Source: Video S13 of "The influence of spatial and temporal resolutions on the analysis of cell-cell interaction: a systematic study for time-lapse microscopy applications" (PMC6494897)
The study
The authors use simulated videos and real co-cultures to test how pixel size and frame rate affect automatic cell tracking and measures of cell motion and cell-cell interaction. Human HER2+ breast cancer cells (BT474) and immune cells (PBMCs from healthy donors) are mixed, 1:10, in a 3D collagen gel inside a microfluidic chamber.

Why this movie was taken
It is one of seven regions (Videos S12-S18) cropped from the comparative (treated) experiment; Videos S6-S11 are the untreated control. The treatment is not named in the text. Each crop is centred on one target cancer cell. Single panel, transmitted light, grey scale; cells are unlabelled, so no colour reports anything. Images were taken every 20 s for 3 h at 0.454 µm/pixel, making the crop about 137 µm wide if not rescaled. The file has 541 frames, matching 3 h at 20 s. No clock or scale bar is printed.

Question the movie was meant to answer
How do immune cells move around the central target cell, and how long do they stay near it?

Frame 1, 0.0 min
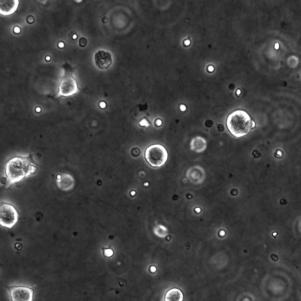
This is a tumour-immune co-culture in a collagen gel. HER2+ BT474 cancer cells lie among about ten times as many donor PBMCs, a mix mainly of T, B and NK lymphocytes with some monocytes. In such gels, motile lymphocytes generally crawl amoeboid-style, squeezing through fibre gaps by actomyosin contraction and sampling cell surfaces as they go. Most contacts are brief. If receptors engage strongly, the immune cell stops, forms a synapse, and NK or cytotoxic T cells may release perforin and granzymes. The treatment is unnamed, so whether it promotes such arrest, for example by antibody bridging, is open. The movie asks how immune cells move around the central target and how long they stay.

At the start, the target is round with a smooth, continuous edge and no obvious blebs, consistent with an intact cell that has not spread in the matrix. The much smaller, compact bodies scattered around it are probably PBMCs. One out-of-focus body lies close beside the target and two bright ones sit just above, but none is clearly bound. Some other large cells, probably also BT474, are angular, as if gripping collagen, and a few carry small bright bodies at their margins, either attached immune cells or blebs. Blurred cells lie at other depths, so apparent closeness need not mean contact.

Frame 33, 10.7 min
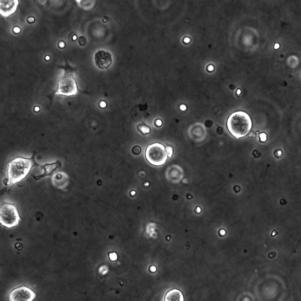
The target has gained a close companion, most likely a crawling immune cell that arrived from another depth. A bright body appears over the target's edge by 1.7 min, flattens along its upper side by 5.3 min, then shifts to the flank. Its repeated reshaping suggests actin-driven probing of the surface, though a bleb or overlap in depth remains possible. The target stays round and sharp-edged, so there is no sign of damage yet.

The body on the margin of the large neighbour behaves like an immune cell rather than a bleb: it spreads, rounds up and moves away, leaving a thin strand, perhaps a retraction fibre. Beside the angular cell, another body pulls away and extends branched processes. A lobed cell above the target creeps closer, and a blurred round one also approaches.

Most small compact bodies barely move, so my earlier assumption that they are probably PBMCs was too broad; many may be inactive cells or debris.

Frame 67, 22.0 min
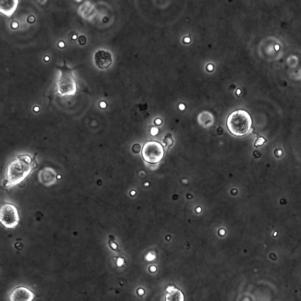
One motile cell, probably immune, is working over the target's surface rather than settling on it. The first companion reshapes repeatedly on its flank until about 20 min, then stretches up and away from 21.3 min; by 22 min only a small foot still touches the rim. It is letting go, probably by weakening its adhesions and pulling in its rear. The blurred cell seen approaching earlier overlaps that flank from 12 min and moves round to the target's underside by 21.3 min, but it stays out of focus, so it probably passes at another depth and need not be touching. The lobed cell above rounds up by about 18 min with a narrow gap still open. The target remains round and sharp-edged: contact so far has caused no visible injury.

The branched cell beside the angular neighbour rounds up and returns, overlapping its margin by 22 min, so its earlier withdrawal was temporary. The immune cell at the large neighbour keeps reshaping just off the margin, still joined to it by a thin strand.

Below the target, a pair touches and separates while other cells alternate between round and branched forms. This fits cycles of actin protrusion and actomyosin contraction, and shows immune cells also meet one another.

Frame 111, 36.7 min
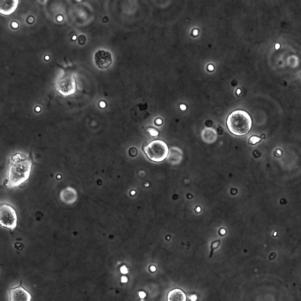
The target's first companion leaves, tours the surroundings and comes back. It comes clear of the rim at about 22.3 min, slides past the rounded cell above the target, briefly touching it until about 25 min, and skirts the upper rim with a protrusion out. From 26 min it lies beyond the small dark-rimmed body beside the target, sending out branches, then loops round below. It reaches the lower margin again at 34 to 34.7 min and climbs the near flank, flattening into a pointed shoulder by 36.7 min. The target therefore has some 12 min with no settled contact, and the return suggests local searching or retained attraction, though chance is possible. The shoulder is the visitor spread thin, not damage to the target.

The blurred cell passes under or over the target from about 24 to 28 min and comes out by 29 min on the same flank it first reached. Its constant blur supports travel at another depth.

The immune cell near the large neighbour loses its thin strand at about 26 to 27 min and stays close but free.

Below, a branched cell crawls past its partner and returns to touch it. Higher up, a compact, quiet cell repeatedly stretches and rounds between 29 and 36.7 min, so at least some still bodies are resting live cells.

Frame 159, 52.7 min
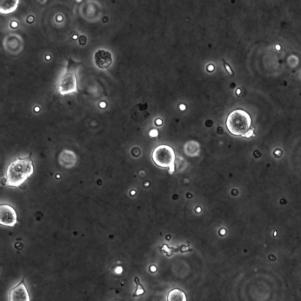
The target is still being patrolled rather than injured. The shoulder formed by the returned visitor lengthens and changes shape until 42 min, slips toward the underside by 44 min and is gone by 44.7 min, leaving a smooth rim. This fits a flattened immune cell crawling over the surface, not a lasting deformation. A branched body, probably the same visitor, comes out on the opposite upper flank at 45.3 to 46 min, moves to the lower flank by 50 min, then stretches into a narrow finger pointing away. It may be starting to leave with its rear still attached, though a protrusion of the target itself is possible. The blurred cell overlaps this same flank for much of the time, but remains at another depth.

On the large round neighbour, the immune cell that had stood just off the margin docks by about 42 min and stays there, still reshaping: a steadier contact, but not proof of a synapse.

Elsewhere, a compact cell that had stretched earlier switches to crawling after 44.7 min, branching and then becoming spindle-shaped as it travels past another still body. Below the target, two crawlers, one from the edge of another large cell, converge end to end by 52.7 min.

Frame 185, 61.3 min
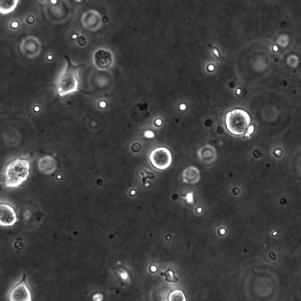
The target's visitor has let go. Its finger bunches into a lobed body at the target's lower margin at 54 min, hangs by a thin link at 55.7 min, and by 57 min is a separate, compact cell that then crawls away, sending out branches. This settles the earlier doubt: the finger was an immune cell's trailing attachment, not a protrusion of the target. Its rear adhesions probably gave way under actomyosin contraction. The target is left round and smooth-rimmed, so this long, interrupted visit ended without visible killing, though delayed death remains possible.

The two crawlers below bunch together at 54 min and separate by 57 min. One heads toward the target, covering about 27 µm in 4 min on the stated scale, near 7 µm per min, and at 61.3 min is branching just below it, still moving. Its approach could be chance or attraction. The other moves toward the large cell below.

On the large round neighbour, the docked immune cell stays attached. The spindle-shaped crawler rounds up beside a still body, then stretches and moves on.

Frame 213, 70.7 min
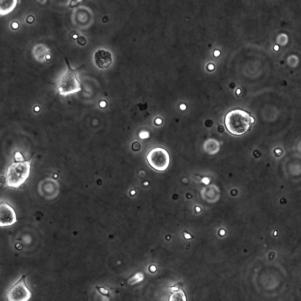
The crawler that came up to the target does not engage it: it skirts the target's underside from 62 to 63.3 min without pausing and moves on. This weakens the idea of attraction. It then runs into a second motile cell, the one that had just left the target; the two bunch together by 65 to 66 min and separate by 67.7 min, one heading back upward and the other away. Which is which is uncertain after the merger, but this is another brief encounter between probable immune cells.

The target now has no clear companion. The flank facing the small dark-rimmed body is slightly pointed from about 65 min; with no cell seen on it, this is probably a minor shape change, without blebbing or rupture.

On the large round neighbour, the attached immune cell slides along the flank and flattens by 69 min, so adhesion persists while it crawls. On the angular cell at far left, a bright body rises from the upper margin by 70.7 min, perhaps an immune cell rounding up, although a bleb is possible. Near the bottom, a branched cell reaches another large cell and remains against it.

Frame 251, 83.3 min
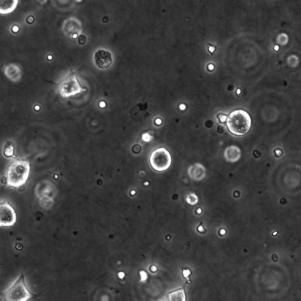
The immune cells here keep making transient contacts and letting go, while the target stays unvisited. Its slightly pointed flank smooths out by 75 min, so that was a passing shape change.

On the large round neighbour, the attached immune cell crawls over the upper rim, flattens near 77 min, and emerges on the opposite flank by 79 min. By 83.3 min it bulges outward, still attached. Such sliding argues against a fixed synapse, and its host remains intact.

Below the target, two crawlers, probably the pair that parted earlier, meet again around 79 min and separate by 81.3 min. One spreads and branches beyond a still body; the other rounds up.

The body on the far-left angular cell spreads over the margin, then stands clear by 83.3 min, favouring an immune cell over a bleb. The branched cell on the bottom large cell also detaches, so its stay was temporary. At upper right, one of two quiet compact cells starts reshaping and moving, another resting cell becoming active.

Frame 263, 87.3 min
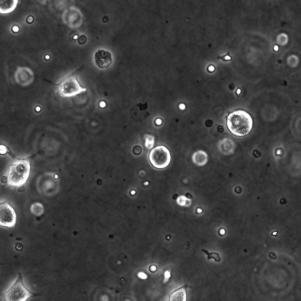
The target has company again: a motile cell, probably an immune cell that had been waiting just above it, advances and by about 86 to 87 min lies against the upper rim as a compact, two-lobed body. The target keeps a smooth edge, so this looks like a new contact without visible injury, though one focal plane cannot prove adhesion.

On the large round neighbour, the bulging immune cell is drawn back in, flattening from 84.7 min into a thin cap that is no longer distinct by 87.3 min. It has probably crawled over or under its host; loss from view does not show detachment, and the host stays intact.

Elsewhere, crawling cells alternate between compact and spread forms. The upper-right one elongates, spreads thin and branches near 86 min, then leaves its still partner trailing a tail. Of the lower pair, the one that had crossed beyond a still body draws up by 83.3 min, then branches again and moves roughly 14 µm on the stated scale, while its rounded former partner stays near its place. Such cycles fit actin-driven protrusion followed by rear contraction. The cell that cleared the far-left host moves a little further off.

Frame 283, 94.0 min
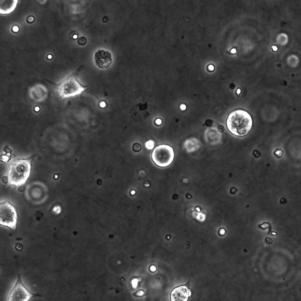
The target's newest companion is holding on: the two-lobed cell pulls in to a smooth, rounded body by 90.7 min and stays against the upper rim to 94 min. It has stopped crawling, probably by drawing in its protrusions, which could be an early stable contact or just a pause. The target shifts slightly but stays round and intact.

The immune cell that vanished over the large round neighbour had probably not left: its host's surface looks more textured from about 90.7 min, and a lump appears at its lower rim by 93 min. The cell that had cleared the far-left host comes back, reaching its upper margin by about 91 min and spreading there, so that departure was also brief.

At the bottom large cell, a crawler docks by 89.7 min and climbs over its margin. The host then looks rounder and lumpier, through either a spread immune cell or its own rounding; death is not shown.

Below the target, a lobed cell reaches a small body and keeps reshaping around it. The lower branched crawler covers roughly 40 µm, turning to reach other small bodies, while the upper-right crawler revisits its still partner, leaves again and rounds up.

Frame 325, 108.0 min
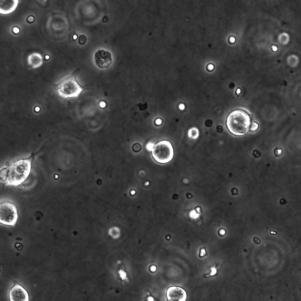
The target's companion is now tightly engaged: it flattens toward the target from about 98.7 min and stays joined at a broad contact through 108 min. Held since roughly 87 min, this could be an immune synapse, but firm adhesion alone would look the same. The target's rim bends slightly at the junction, without blebs or rupture, so no killing is visible. A blurred cell comes into focus beside the target by 98.7 min but moves off without touching.

On the large round neighbour, the hidden visitor apparently resurfaces on the far flank at about 102 to 103 min and slides along it, supporting the view that it never left. Meanwhile a second, blurred round cell drifts in from the opposite side, disappears behind the host by 106 min and shows as a pale crescent beyond its far upper rim at 107 to 108 min, with the sharp visitor still on the flank. It is probably crossing at another depth.

At the bottom large cell, the crawler emerges by 98.7 min, detaches and stretches away. Its host is left smooth, so the earlier lumpiness was mainly the visitor. The bottom-left cell loses its point by 103.3 min, probably releasing collagen.

The lobed cell leaves its small body, meets another crawler and apparently returns. The visitor on the far-left host spreads over its outline and climbs onto it.

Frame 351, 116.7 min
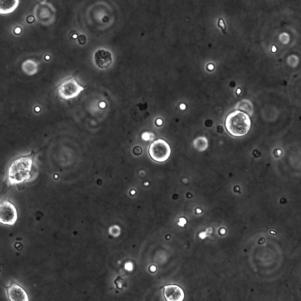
The target's tightest visitor loosens its hold. It stays joined until about 111 min, stretches away from the upper rim between 112.3 and 113.7 min, then draws up into a lobed body barely clear of the surface, probably by weakening its adhesion and pulling in its rear. After roughly 25 min of contact, the target is round, with the bend at the junction gone. A brief synapse remains possible, but my "tightly engaged" reading did not become lasting arrest, and no killing is visible.

On the large round neighbour, two cells must be kept apart. The sharp visitor flattens onto the host by 109 to 110 min and shows only as angular edges and a knob at the upper rim near 114 min. The pale, ringed body that emerges over the upper rim from 110 min is the blurred cell that went behind the host, coming out on its far side. The visitor has probably stayed attached.

Below, the lobed cell finally leaves its small body. Two crawlers meet and part, one approaching a still cell while the other heads down. A body branches over the bottom large cell and is gone by 116.7 min, leaving it smooth. The rounded upper-right crawler resumes moving as a spindle. The far-left host first narrows, then broadens and becomes lumpy as a blurred body overlaps it, so injury cannot be inferred.

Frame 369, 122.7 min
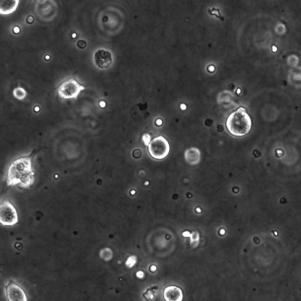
The target's visitor has not gone. It stays beside the upper flank, drawing up at about 118 to 120 min, and by 122.7 min it is a compact, two-lobed cell against the rim. It probably kept or renewed a small adhesion. The target has a slight peak on top but remains intact.

The large round neighbour keeps its long-term visitor. From 118.7 to 120.7 min a sharp, angular body spreads over its upper rim and side, runs back along the top by 121.3 min and bunches into a small knob by 122 to 122.7 min. This is most likely the flattened immune cell gathering itself. The pale, blurred cell that crossed at another depth slides over the same rim and stands clear by 122 min, trailing a short tail back toward the knob, so a passing contact with the host or its visitor is possible. No lysis is visible.

Below, two crawlers converge and remain joined from about 120.7 min. At the bottom large cell, a body emerges from the margin, meets the branched crawler near 120.7 min, and the two separate; a branched cell lies beside the host again.

On the far-left host, a sharp lobe appears from 120 min inside the outline of a still-blurred cell. These are two cells at different depths, and the lobe is probably the climbing visitor rather than host blebbing.

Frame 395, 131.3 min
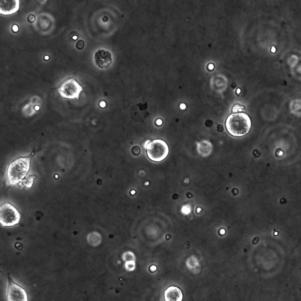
The target's immune visitor re-engages. It stretches briefly at 124 min, draws close by 125.7 min, pushes a lobe outward at 128.3 min, then lies low against the upper flank by 131.3 min. It probably renews adhesion while still probing. The target's peak disappears and its rim stays smooth, so no injury is visible.

On the large round neighbour, the knob swells from 123 min into a lobed, cell-sized cap by 125 min and stays on the upper rim. Its growth in place fits the flattened visitor drawing itself up into view, though a newly surfaced cell or a bleb is possible. The blurred cell moves away with its short tail behind it.

The far-left host regains a clean outline as its lobe separates into a sharp, branched cell at the flank, supporting a climbing cell; the blurred cell behind it stays a separate disc.

Below, one joined pair splits by 127 min, one member reaching a small still body and the other leaving focus; nearby, two other cells meet and stay together. The bottom large cell loses its branched neighbour. At left, a rounded cell drifts onto a small body and reshapes around it.

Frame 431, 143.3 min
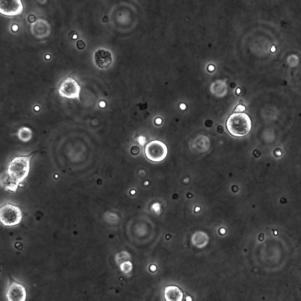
The target's visitor is loosening its hold again, this time further than before. It lies on the upper flank until 133.3 min, pushes outward by 135.3 min, stretches at 139.3 min, then draws up into a compact body barely clear of the rim by 143.3 min. A thin tether could remain, and it has re-engaged before. The target stays round and smooth-edged, without visible killing.

On the large round neighbour, the cap contracts from a lobed shape into a narrow peak with tapered shoulders, still joined at about the same place. Having persisted for some 20 min, it fits an anchored immune cell better than a typical short-lived bleb.

The far-left host's visitor crawls along its lower edge to the opposite flank, while a body emerges beside the bottom large cell, so it was probably hidden against that host.

Below, the paired cells pivot and stay side by side throughout, longer than most immune-immune encounters here. One turns blurred while the other stays sharp, so part of this closeness may be overlap in depth rather than adhesion. Other cells leave small bodies and crawl off; a long-still rounded one elongates and moves after 139.3 min.

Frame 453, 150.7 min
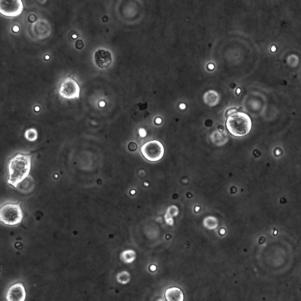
The target's visitor now looks detached: it lingers at the upper flank to about 147 min, then rounds up with a narrow gap by 150.7 min. A fine tether or renewed contact remains possible. From about 148 min the target develops a small point on the flank facing the small dark-rimmed body, perhaps from local membrane tension or a hidden contact, but its rim stays continuous, with no visible killing.

On the large round neighbour, the peaked cap spreads into a low, pale cap by 150.7 min. This supports a reshaping, adherent immune cell. A blurred cell drifts to the lower flank, though its depth leaves contact uncertain.

The far-left host's visitor bunches at its lower tip and is still there as a small lobe at 150.7 min, holding on while it reshapes. The ringed body that comes out beside the tip is a blurred cell passing at another depth.

Below, the long-paired cells part by 147 min, so theirs was not a lasting bond. Two other motile cells meet near 145.7 min and travel on together, while another touches a still body at 148.3 min, then draws back: brief sampling continues away from the target.

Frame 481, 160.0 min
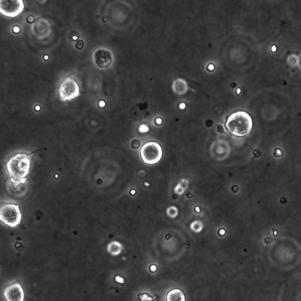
The target loses its last attachments. The visitor shifts away from the upper rim, widening its gap, so its detachment now looks real. The left-flank point sharpens toward a small dark-rimmed body until about 158 min, touching or nearly touching it at 155 to 157 min, then the target rounds up by 160 min. This fits a short-lived tether pulled taut and released, though its nature is unknown; no rupture or blebbing follows.

On the large round neighbour, the cap slides inward from the rim and appears as a round body over the host's left side at 157 min, then becomes indistinct. It has probably crawled over or under the host rather than left.

The far-left host gains a second visitor: a nearby round cell elongates, meets its upper margin around 154 to 155 min and climbs on. The host's new lumpiness therefore reflects overlap, not necessarily injury.

Below, the travelling pair parts by 155 min. Another crawler overlaps a small body at 157 to 158 min, then moves clear. A body emerges beside the bottom large cell and branches.

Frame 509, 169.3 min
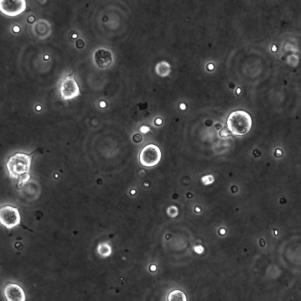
The target is left without an immune visitor again. The small dark-rimmed body does not leave at once: it moves round from the flank toward the upper side, staying close until about 168 min, and only then draws off. The target becomes slightly oval and shifts a little, but its rim stays smooth, so the released contact has left no visible injury.

On the large round neighbour, a body emerges at the lower flank by 161.7 min, flattens into a thin, irregular margin near 166 min, then forms a small lobe by 169.3 min. It is probably the hidden visitor resurfacing, though the blurred cell overlaps here and could be the source.

On the far-left host, the lower contact narrows while the blurred cell beneath moves away.

Below the target, the lobed cell approaches, compacts by 164.7 min, then turns away untouched. Another crawler climbs to a round cell, stays beside it to 167.7 min, then disappears, having moved over, under or out of focus. Higher up, a rounded cell with a short tail, probably a uropod, travels about 11 µm. It is most likely the blurred cell that crossed behind the large neighbour, now nearer focus, and it shows that rounded cells can migrate too.

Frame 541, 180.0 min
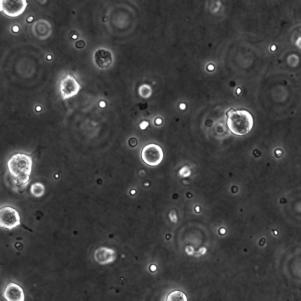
The target ends the movie intact and unvisited: it rounds up again with a smooth rim, so repeated immune visits have produced no visible killing in 3 h, although sublethal injury or later death remains possible. The lobed cell nearby rounds up by 173 min, crawls closer, then lingers over a small body without reaching the target.

On the large round neighbour, the lower lobe gives way to a peak on the near flank by 176 to 178 min, then a small cap at the upper rim. This supports an attached immune cell sliding over its host. The far-left host releases one visitor, which bulges out at 176.3 min and stands clear and round by 180 min; the remaining lower lump suggests another stays.

Below, a blurred cell circles a rounded one and overlaps it by 178.3 min. Another crawler branches, ending as two lobes joined by a thin bridge, probably one cell squeezing through the matrix, though two touching cells are possible. The tailed rounded cell migrates another 13 µm or so.

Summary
Motile cells, probably immune cells, crawl through the collagen by repeatedly reshaping, presumably through actin protrusion and actomyosin contraction. They touch cancer cells, slide over them and usually let go. What was probably one cell worked over the target from about 1 to 22 min, left for about 12 min, returned at about 34 min, and finally let go by 57 min through a narrow trailing attachment. After some 30 min without a companion, a cell that had waited just above docked at 86 to 87 min and flattened against the target from about 99 to 111 min. It loosened by 114 min, was back against the rim by about 120 to 123 min, and left at about 144 to 150 min. The large round neighbour carried a sliding visitor for most of the movie, and the far-left host gained and released climbers. Blurred round cells also crossed these hosts at other depths, where overlap imitates contact. Motile cells met one another too, mostly briefly. The target kept a smooth rim, with passing bumps but no sustained blebbing or rupture. No killing is visible, though sublethal injury or later death cannot be excluded.

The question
Partly answered. Immune cells stay near the target in long but unstable visits. The first spans about 55 min but only some 43 min against the cell, in two bouts; it slid round the rim. The second spans about 60 min, with loosening and renewal, and held mainly to the upper flank. For comparison, in 2D microwells human NK cells stayed rounded and flattened on their targets for 29 min on average when resting and 65 min when IL-2-activated, often followed by looser attachment, and some made laps round the target [PMC3945532]. The cells here are not typed, so that is only a guide. Others passed within a few micrometres without stopping. The target is clear of companions at 61.3 and 180 min, occupied at 94 min, and nearly released at 143.3 min. Successive images all differ and the movement between them is even, which agrees with 20 s steps, but the scale is unverified, identities were lost at times and depth hides true contact. In one untreated region (Video S6), the central cell had one clear visit, only minutes long, but single regions cannot show a treatment effect.

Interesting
First, a sharp visitor docks on the large round neighbour at about 42 min and is seen, with gaps, sliding on it to 180 min. The pale cell that leaves at 122 min is another one, crossing at a different depth. If one cell is involved, this contact lasts over 2 h while moving. This resembles a kinapse more than arrest; naive human CD8 T cells can hold motile contacts for over 3 h on stimulatory spots without a stable synapse [PMC5775504]. It could be adhesion alone. Confidence is moderate. Live actin, calcium and lytic-granule reporters, with target-death dyes, would test it.

Second, the second visitor returned to its starting area: it can be followed from beside a still body above the target, onto the target and back beside the same body by 180 min, with one ambiguous moment at 23 to 24 min when another cell passed over it. It could be reusing a matrix path or be confined there. Confidence is moderate. Nuclear labels, 3D tracking and collagen reflection imaging would help.

Third, a dark, granular large cell at upper left keeps its place and appearance all movie, while the target shifts and the angular cell beside it draws in a long process and becomes compact. It may have died before imaging; a similar unmoving granular cell lies in the untreated region, so treatment need not be the cause. Confidence is moderate; a viability dye would tell, and could show whether visitors avoid dead cells.

